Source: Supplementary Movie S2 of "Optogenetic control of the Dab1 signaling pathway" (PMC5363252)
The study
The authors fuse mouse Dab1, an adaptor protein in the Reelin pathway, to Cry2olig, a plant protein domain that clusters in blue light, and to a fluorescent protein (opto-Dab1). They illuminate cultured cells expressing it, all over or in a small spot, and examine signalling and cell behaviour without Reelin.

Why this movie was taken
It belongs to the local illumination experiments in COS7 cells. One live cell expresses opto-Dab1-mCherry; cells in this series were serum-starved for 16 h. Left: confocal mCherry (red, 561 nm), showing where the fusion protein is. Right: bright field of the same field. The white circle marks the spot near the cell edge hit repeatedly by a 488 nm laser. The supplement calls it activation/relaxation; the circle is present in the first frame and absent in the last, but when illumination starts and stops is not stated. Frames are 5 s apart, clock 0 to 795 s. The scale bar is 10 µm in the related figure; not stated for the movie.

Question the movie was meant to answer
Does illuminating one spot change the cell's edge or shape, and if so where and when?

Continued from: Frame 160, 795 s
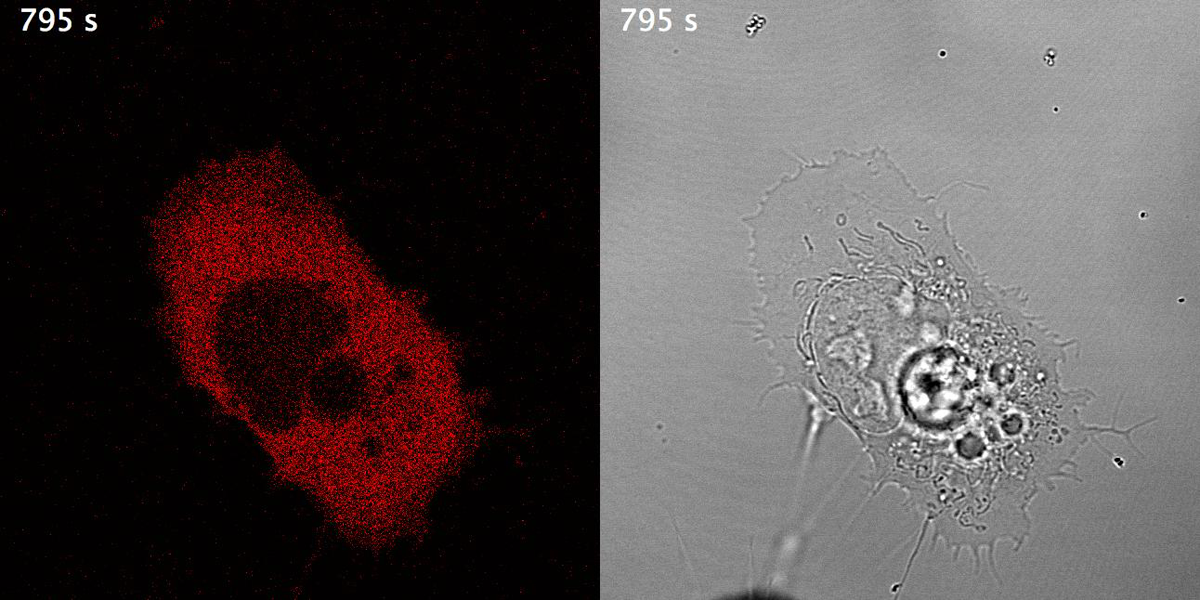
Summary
Opto-Dab1 replaces Reelin-driven clustering with light. Cry2olig should gather Dab1, letting Src-family kinases phosphorylate it and recruit partners that reach Rac and actin; none of these steps is imaged. At 0 s the fusion is diffuse and the target edge is concave. The cell ruffles there within about 30 s and fills the hollow by 60 s. It then cycles through folding at 115-120 s, rebuilding by 140 s, loss by 200 s and regrowth by 230 s. The third sheet survives and spreads past the spot by 305-330 s. Opto-Dab1 enrichment appears at about 135 s, reaches some 1.75 times the perinuclear signal by 165-200 s, and forms a compact patch by 285-305 s and a dense, grainy one by 400 s (about 2.4 times), probably reflecting clustering. The rim starts to retract at about 365-375 s, the circle goes after 395 s, and by 440 s the apex has lost about 5 µm (if the bar is 10 µm). The edge slowly regains part of this from 445 s, and a neighbouring lobe grows by 4-5 µm from 575 s. The patch weakens, obscured at times by focal shifts; at similar low planes it falls from nearly 3 times the neighbouring lamella at 440 s to 2 at 585 s and 1.2 by 775-795 s.

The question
The movie answers where and when: the target edge ruffles by 30-40 s, is convex at 60 and 140 s, and by 305-375 s has become a broad sheet where 0 s shows a hollow. It then partly retracts by 440 s, as the supplement's "protrusion/retraction" implies, but never returns to the hollow and later regrows. The retraction begins 20-30 s before the circle disappears and while the patch is still dense, so loss of clusters cannot have started it. The circle probably marks illumination from 0 to 395 s, because in two companion COS7 movies it appears just after clock zero and is also drawn for 80 frames. Cause is less clear from this cell alone. The first ruffle precedes any convincing patch, and the cell also ruffles elsewhere (about 40 and 220-225 s, and a far-flank veil at 435-500 s). A companion movie helps: a COS7 cell carrying the Dab1 5F mutant gathers an even stronger patch under the spot, yet its edge stays still. Light and clustering alone were therefore not enough in that cell, which points to tyrosine phosphorylation. It is one cell, and it does not show that clustering is required.

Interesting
The tail opposite the target draws in by perhaps 8-10 µm (if the bar is 10 µm), mostly between 200 and 400 s, leaving fibres. Front-rear coupling through tension or RhoA could explain it, but so could spontaneous retraction. The retraction is certain, the link weak. Test by moving the spot, inhibiting ROCK and imaging a RhoA sensor.

The front collapses twice before its third sheet spreads, and even that sheet loses its apex after 375 s, when opto-Dab1 is densest. More clustering does not simply mean more protrusion; immature adhesions, rising tension or negative feedback on Dab1 signalling could limit it. The mismatch is clear, its cause a guess. Test with paxillin, actin and phospho-Dab1 readouts, varying light dose and matrix.

Mitochondria thin out in the lamella facing the target: threads crowd it at 0 and 140 s but are sparse by 400 and 795 s. Actin flow or altered microtubule transport could clear them. I am moderately sure, because focus shifts. Test with mitochondrial and microtubule labels in z-stacks, with unlit and Dab1-mutant controls.

